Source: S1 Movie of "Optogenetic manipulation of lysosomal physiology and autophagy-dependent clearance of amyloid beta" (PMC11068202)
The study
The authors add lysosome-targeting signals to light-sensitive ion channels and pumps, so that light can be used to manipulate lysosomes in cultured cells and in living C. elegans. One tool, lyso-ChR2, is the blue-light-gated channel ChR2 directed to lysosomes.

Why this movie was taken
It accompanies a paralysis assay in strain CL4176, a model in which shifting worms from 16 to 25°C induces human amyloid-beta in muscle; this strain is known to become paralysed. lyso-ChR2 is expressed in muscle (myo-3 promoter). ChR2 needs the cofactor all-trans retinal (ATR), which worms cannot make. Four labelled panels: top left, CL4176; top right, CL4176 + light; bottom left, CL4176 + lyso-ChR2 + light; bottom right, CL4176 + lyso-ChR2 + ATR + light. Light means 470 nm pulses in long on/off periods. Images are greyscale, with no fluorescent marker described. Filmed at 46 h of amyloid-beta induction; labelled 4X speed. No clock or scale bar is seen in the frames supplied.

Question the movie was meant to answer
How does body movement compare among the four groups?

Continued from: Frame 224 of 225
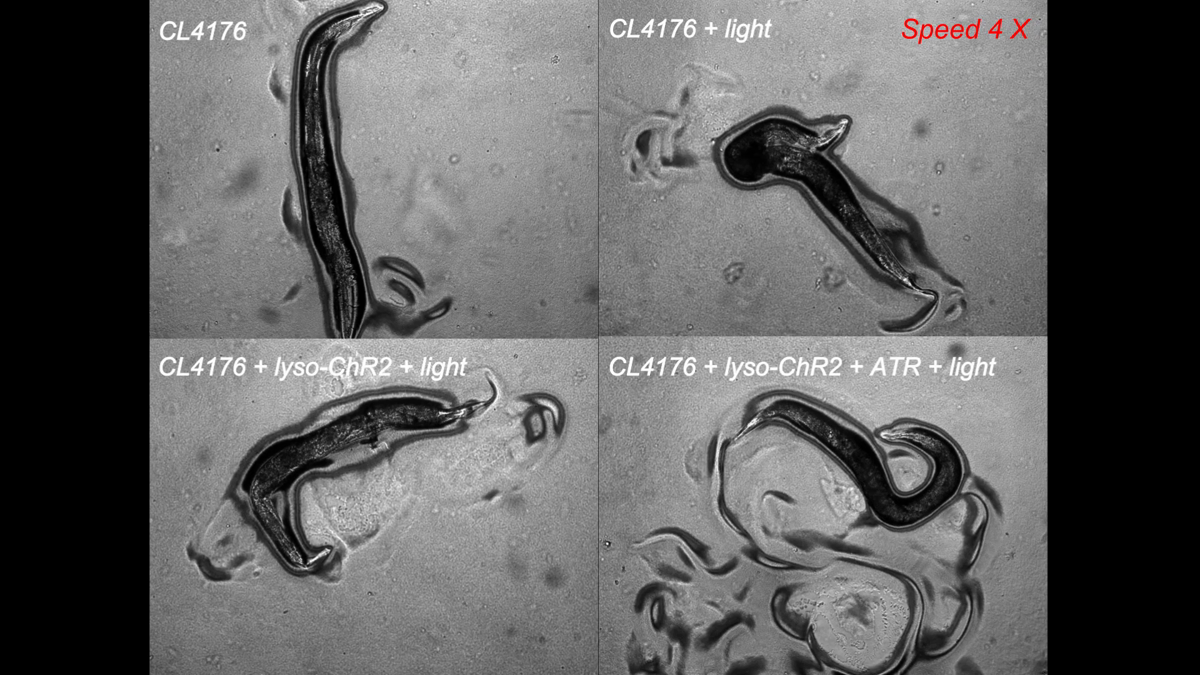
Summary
C. elegans crawls when opposing body-wall muscles shorten and relax in turn, passing bends along a pressurised body. In CL4176, warming induces amyloid-beta in these muscles. The movie compares trunk movement after 46 h; with no clock, I give times as frame numbers.

The worm with lyso-ChR2, ATR and light kept bending its trunk. It advanced about half a body width in frames 1-29, then slid back about 0.4 of a width by 56. From about frame 60 it crawled forward without another reversal: quickest at 56-77, at roughly half a width per interval to 134, slower while a bend behind the head tightened and the mid-body arch flattened (134-190), then faster again. By 218 the tail had been drawn out of its old path, and the body was still creeping forward at 224 while the head made a quick flick. Net travel was about three body widths, roughly a third of its length.

The three control worms moved only one end, probably the head, and held the same trunk shape throughout, apart from a slight opening of the untreated worm's neck bend. They were alive but did not crawl, consistent with weak trunk muscle or reduced neural drive.

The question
Only the worm with lyso-ChR2, ATR and light bent its trunk and crawled. The untreated, light-only and no-ATR worms flexed a tip while their trunks stayed fixed, and I see no consistent ranking among these three. Frames 1, 134, 190 and 224 show the contrast best; frame 56 shows that the moving worm also slid back.

The movie answers clearly for these four animals but only partly for the groups, since each is represented by one worm. It fits protection by active lyso-ChR2, but without ATR-only or ATR-without-light worms, ATR itself is not excluded. Lysosomes and amyloid-beta are not visible.

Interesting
1. Control worms flex one end while the trunk stays still. In the light-only and no-ATR worms the opposite end tapers like a tail, so the mobile end is probably the head; the untreated worm's other end is out of view. Another CL4176 study scored worms that moved only their heads as paralysed (PMC6412921). Head muscle or its nerve-ring input may be spared. I am confident of the pattern, not the cause. Muscle calcium imaging, with amyloid staining by region, would test it.

2. The light-only fold and no-ATR kink persist throughout. They could reflect sustained contraction, or passive muscle held by surface adhesion. I am unsure which. Relaxing muscle with muscimol, or lifting worms into liquid, would help: a passive bend should open once freed, a contracted one only when muscle relaxes.

3. The ATR-fed worm crawls slowly, with one clear backward slide and a tail that seems to cut across its old path by 218. The slide could be an active reversal or a passive slip; protection may be incomplete, or the surface may be slippery. I am fairly sure of the slide and the uneven pace, but no healthy worm is shown for comparison. Tracking many worms, including uninduced ones, on the same surface would separate these.

